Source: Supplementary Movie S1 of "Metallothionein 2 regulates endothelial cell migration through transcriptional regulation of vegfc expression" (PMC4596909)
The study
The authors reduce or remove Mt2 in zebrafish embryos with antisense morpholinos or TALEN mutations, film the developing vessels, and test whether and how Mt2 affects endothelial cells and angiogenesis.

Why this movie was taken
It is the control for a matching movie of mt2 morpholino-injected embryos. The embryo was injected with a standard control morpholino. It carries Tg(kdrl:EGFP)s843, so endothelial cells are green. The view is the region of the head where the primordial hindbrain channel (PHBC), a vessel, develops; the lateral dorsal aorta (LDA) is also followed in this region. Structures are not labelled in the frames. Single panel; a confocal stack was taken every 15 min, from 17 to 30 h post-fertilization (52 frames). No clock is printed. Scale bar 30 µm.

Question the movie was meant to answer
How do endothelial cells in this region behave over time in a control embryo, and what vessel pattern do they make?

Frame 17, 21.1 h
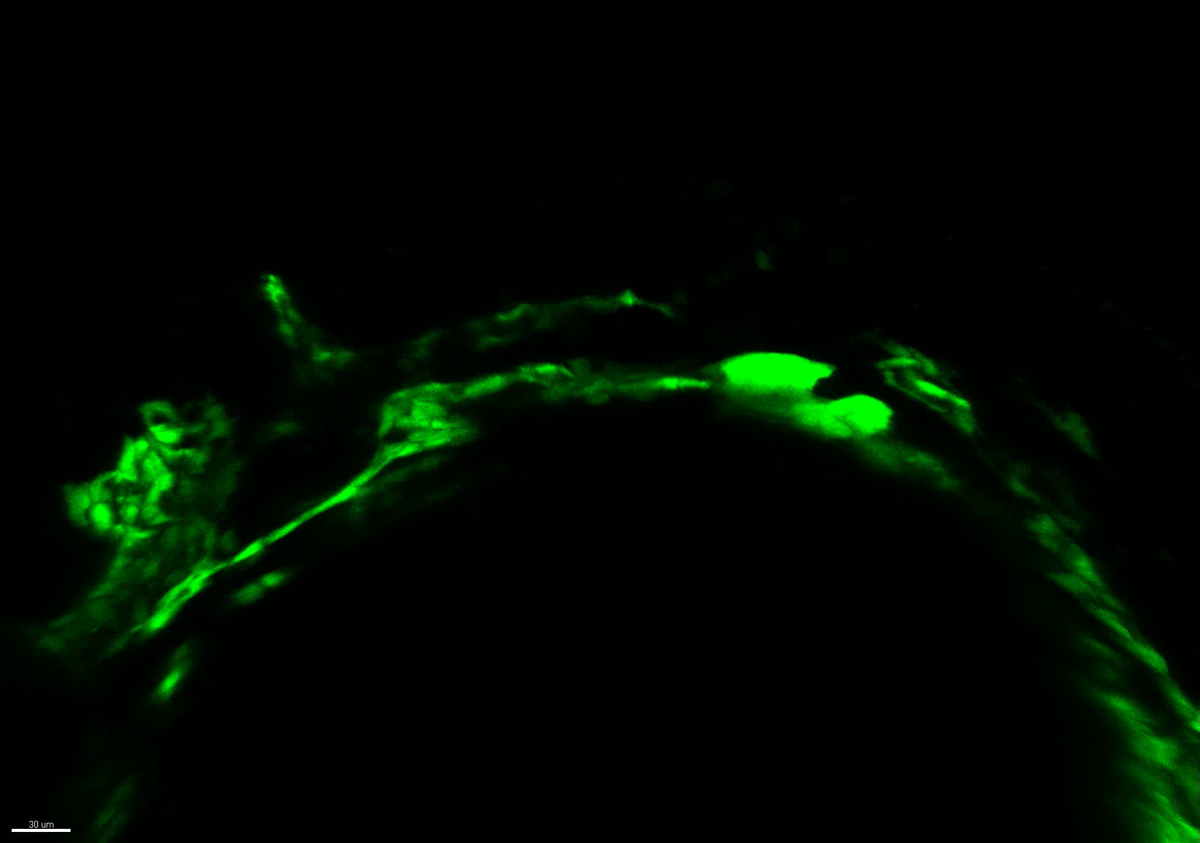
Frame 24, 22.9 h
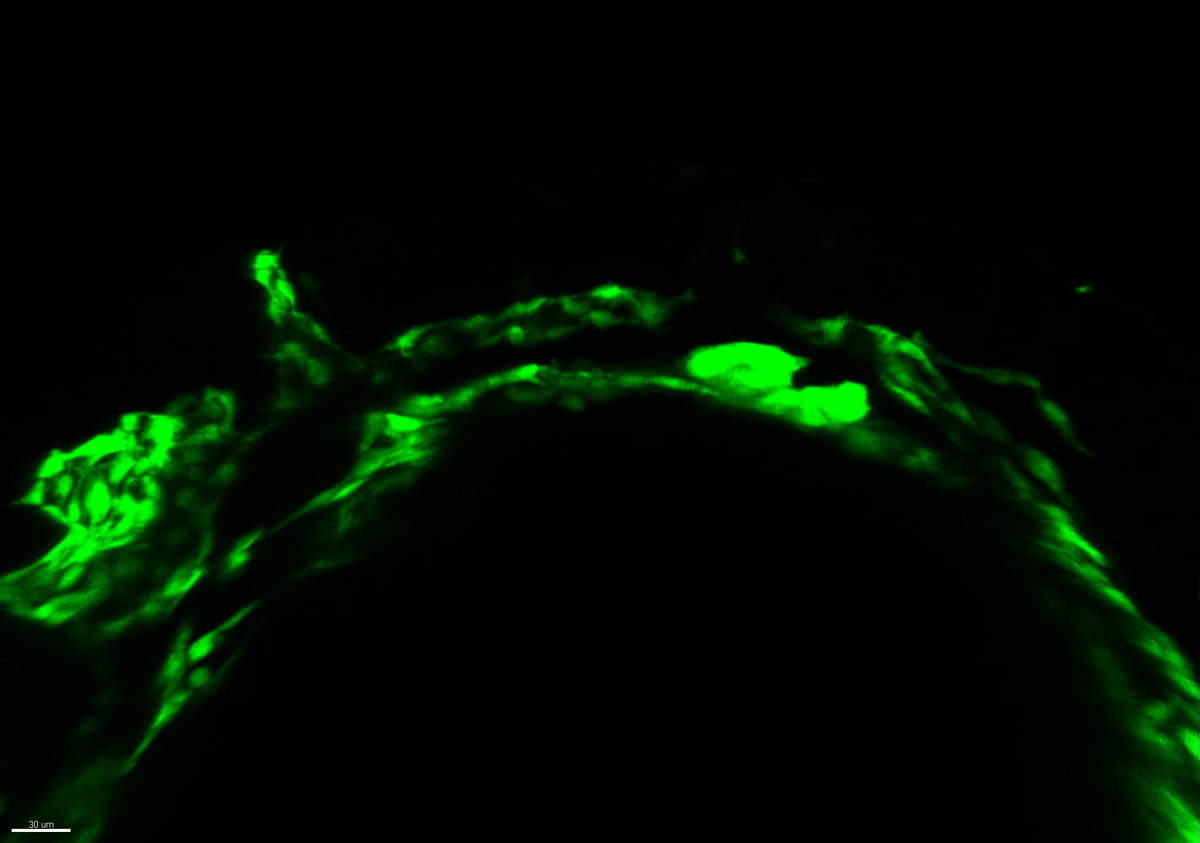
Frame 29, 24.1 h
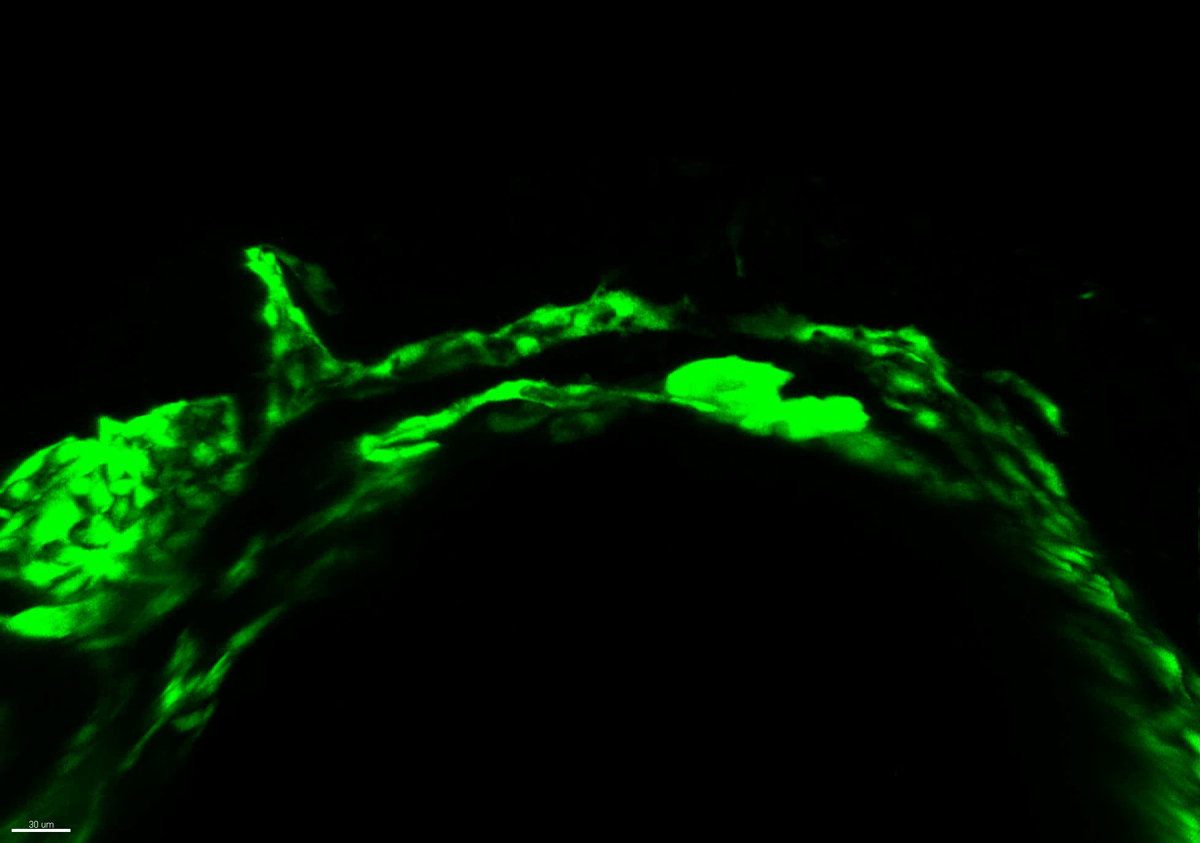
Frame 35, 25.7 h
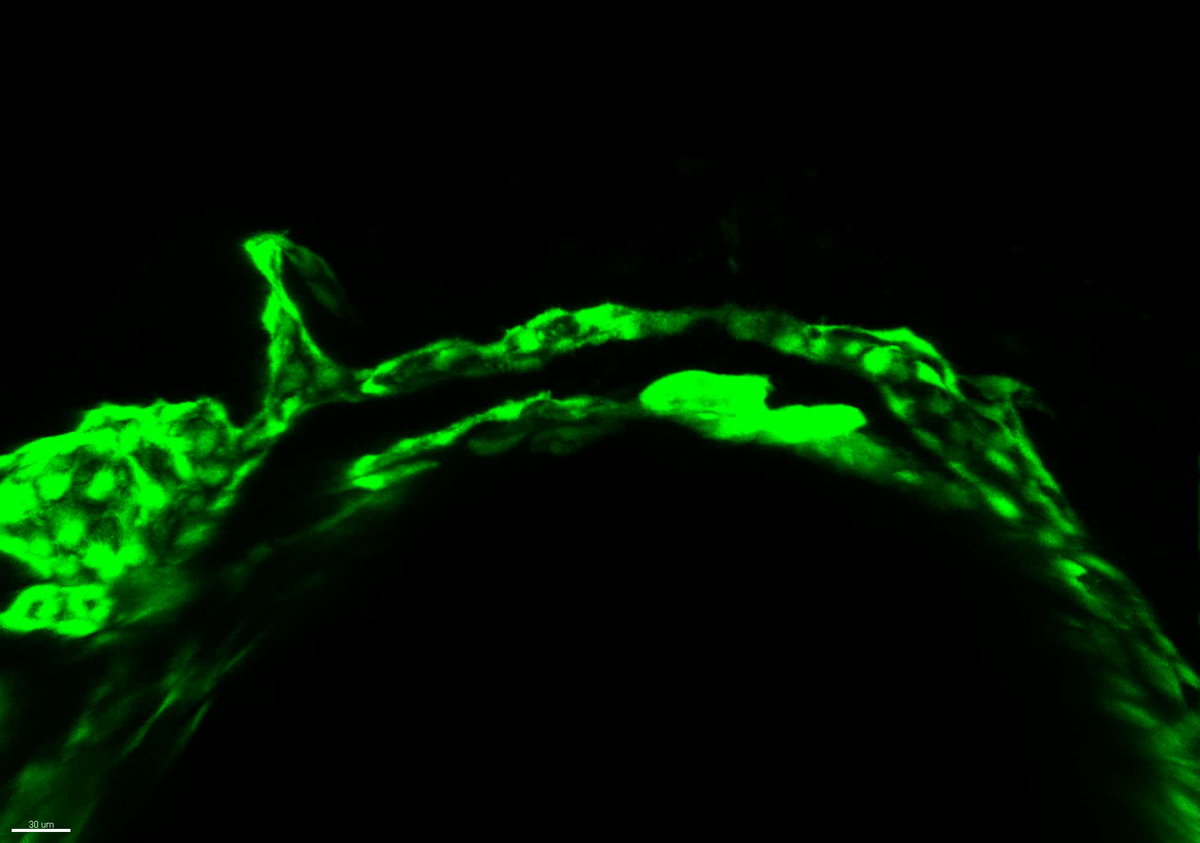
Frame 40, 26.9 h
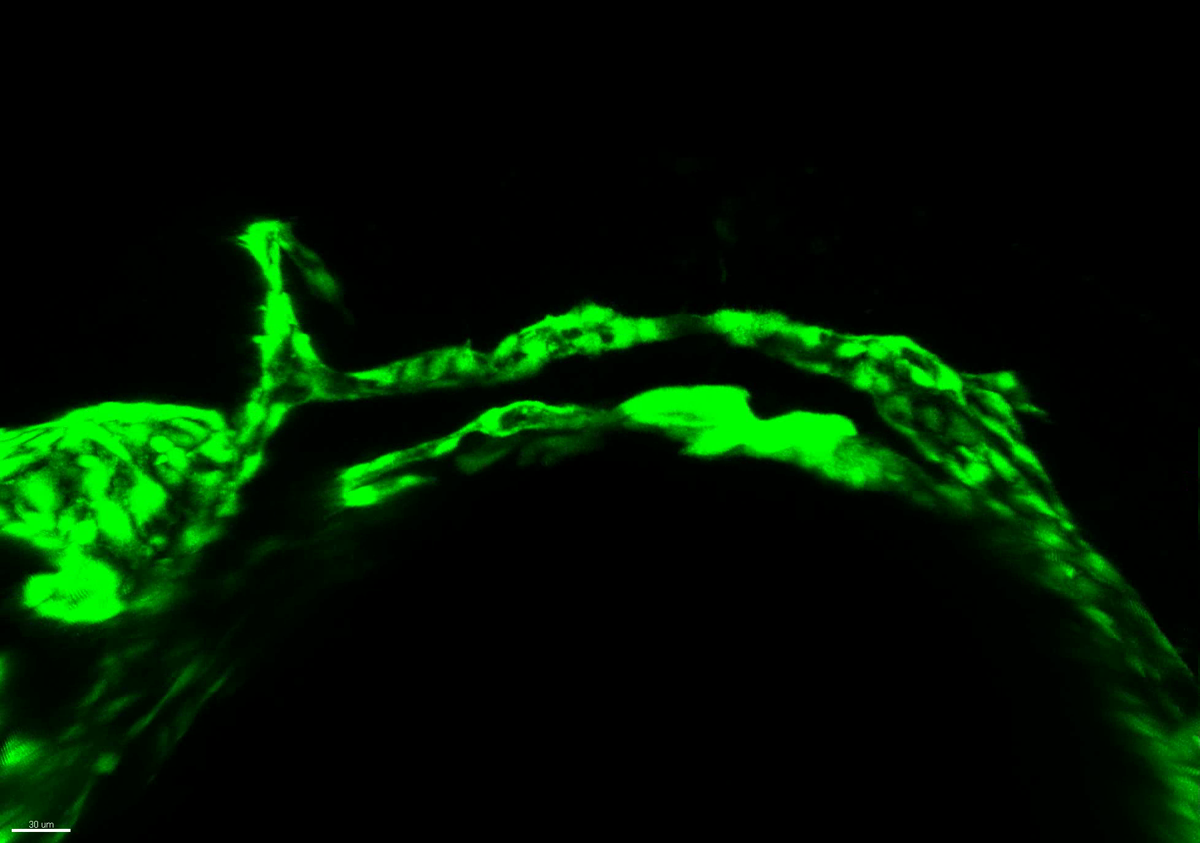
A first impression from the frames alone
Outer cord stalls at a fixed gap, then closes and thickens. Seen: the near-side tip reaches its stopping place by about 21-22 h. The dim gap stays near 30 µm until 24.4 h while the cord behind the tip thickens, and is bridged at 25.7 h. The join then thickens to 8-10 µm. So lengthening pauses while cells accumulate. Inference: closure may wait for enough cells on both sides, for a permissive cue, or for far-side cells to reach contact range. This step is a sensitive place to read an Mt2 effect, because the notes report that the matching morphant gap is still open at 30 h.

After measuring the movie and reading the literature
Vessel gap keeps closing, mainly from behind
In one control zebrafish embryo the front end of a growing head vein nearly stops at about 21 hours, but the gap ahead of it does not wait: in uneven steps it shrinks from about 95 µm to nothing by about 25.5 hours, mostly because the edge of the rear half of the vein moves forward.

Two strands of endothelial cells build the primordial hindbrain channel, one from an anterior cluster (left) and one from a posterior cluster (right). The first reader saw the left strand stop, a gap of about 30 µm persist until 24.4 h, then closure, and proposed that closure waits for cells or a cue.

Tests that could not be run come first. There is one control movie, no nuclear marker and no raw stack, so neither repetition, cell number nor cell identity at the moving edge can be checked.

The stall is real. From about 21.6 h the anterior edge moves 0.5-2.9 µm/h in the image at 7 of 7 thresholds, about 3-7 after correcting for drift. The cord behind it widens from about 6 to 12 µm, but the reporter also brightens, so accumulation is not shown.

The fixed gap is not. It narrows at 19-27 µm/h between 21.6 and 24.4 h at 7 of 7 thresholds; at a low threshold it falls from 95 µm at 21.1 h to 43 at 22.9 h and 13 at 24.1 h, and contact comes at 25.2-25.7 h depending on threshold. Closure is uneven: pauses of 0.5-1.0 h appear, at widths from 14 to 86 µm depending on threshold. None lasts hours at 30 µm. A bright threshold gives 28-44 µm at 23.6-24.4 h, which probably explains the reader's figure, since the posterior lead cell is dim.

The posterior edge does most of the closing, 18-24 µm/h. Uniform brightening of static cells would have made the gap visible earlier than it is, and a brighter body behind the edge shifts too. Yet that body moves less than the edge, so spreading or a local wave of reporter onset may contribute.

In the one mt2 morphant movie the gap stays open to 30 h and the posterior front makes no net advance. That suggested a posterior-specific defect. The paper's stills speak against it: with Vegfc removed or trapped, posterior sprouts advance while the anterior side fails (Fig 3h, 5e-f), and one morphant has a long anterior strand (S1b).

The paper states that the clusters migrate toward each other, and Fig 1d-e draws the anterior strand first and the posterior approach later. Stated connection is about 23 hpf, and controls are continuous at 24 hpf, so this movie's embryo or clock runs about two hours late; staging or temperature could explain it (inference).

What remains is a set of speeds for one embryo, describing an order already drawn. The proposed waiting step is not supported.

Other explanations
1. A waiting step with the gap held near 30 µm for hours (about 3%). For: at threshold 40 the gap is 28-44 µm at 23.6-24.4 h, and the dim posterior lead cell is easy to miss. Against: 0 of 7 thresholds shows it; the longest pause is 1.0 h. Brief pauses of under about 1 h remain possible.
2. kdrl:EGFP switching on progressively in stationary cells (about 12%). For: the reporter brightens throughout, the lead cell is dim. Against: the brightness-scaling test, which excludes uniform brightening but not a local wave of onset; the shifting body.
3. A dim cell spanning the gap all along (about 5%). Against: 2-6 grey levels in the gap until 24.4 h, then 8-28. Very thin filopodia cannot be excluded; raw stacks are needed.
4. Drift makes the near tip look stationary: partly true, it hides about 2-4 µm/h. It does not alter the gap, a difference between two fronts.

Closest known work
Nearest: PMC4596909 (source, opened): same vessel, same control, two-cluster convergence with the order drawn in Fig 1d-e. What is left as new is only the measured speeds and gap widths in one embryo.
- PMC7063472 (opened, PHBC passages): bach2a and vegfc morphants lack the PHBC at 30 hpf; endpoint only.
- PMC12702683 (opened, passages): sprouts from the larval PHBC switch from a slow non-directional to a fast directional, Cxcr4a-dependent phase before joining; different vessels and age (3-5 dpf), one sprout changing phase rather than two unequal partners.
- PMC13511000 (opened, passages): gut vessel junctions made from one side or the other by region; same theme, different vessel.
- PMC7387577 (opened, passages): review of zebrafish endothelial live imaging; none of the passages returned describes PHBC joining.
- PMC5405983, PMC4406013 (opened for PHBC; no match).

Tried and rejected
- Posterior-specific Mt2/Vegfc defect: suggested by 1 of 1 morphant movie, rejected after Figs 3h, 5e-f and S1b.
- 'The gap never rests': withdrawn; pauses of 0.5-1.0 h exist at threshold-dependent widths.
- Fixed near-30 µm gap: tested with 7 absolute thresholds and 3 relative ones. The 30% relative threshold reports false gaps after contact because it follows the bright-to-dim boundary inside the posterior cord.
- Threshold-40 glitches at 22.9 and 26.7 h in the first tracer come from holes in the cord or the thin join.
- Morphant fronts fail where the LDA enters the box (frames 13-19, 40, 49-52); only frames 22-46 used.
- Searches found no paper measuring PHBC gap closure; this is a limit of the search, not proof of absence.

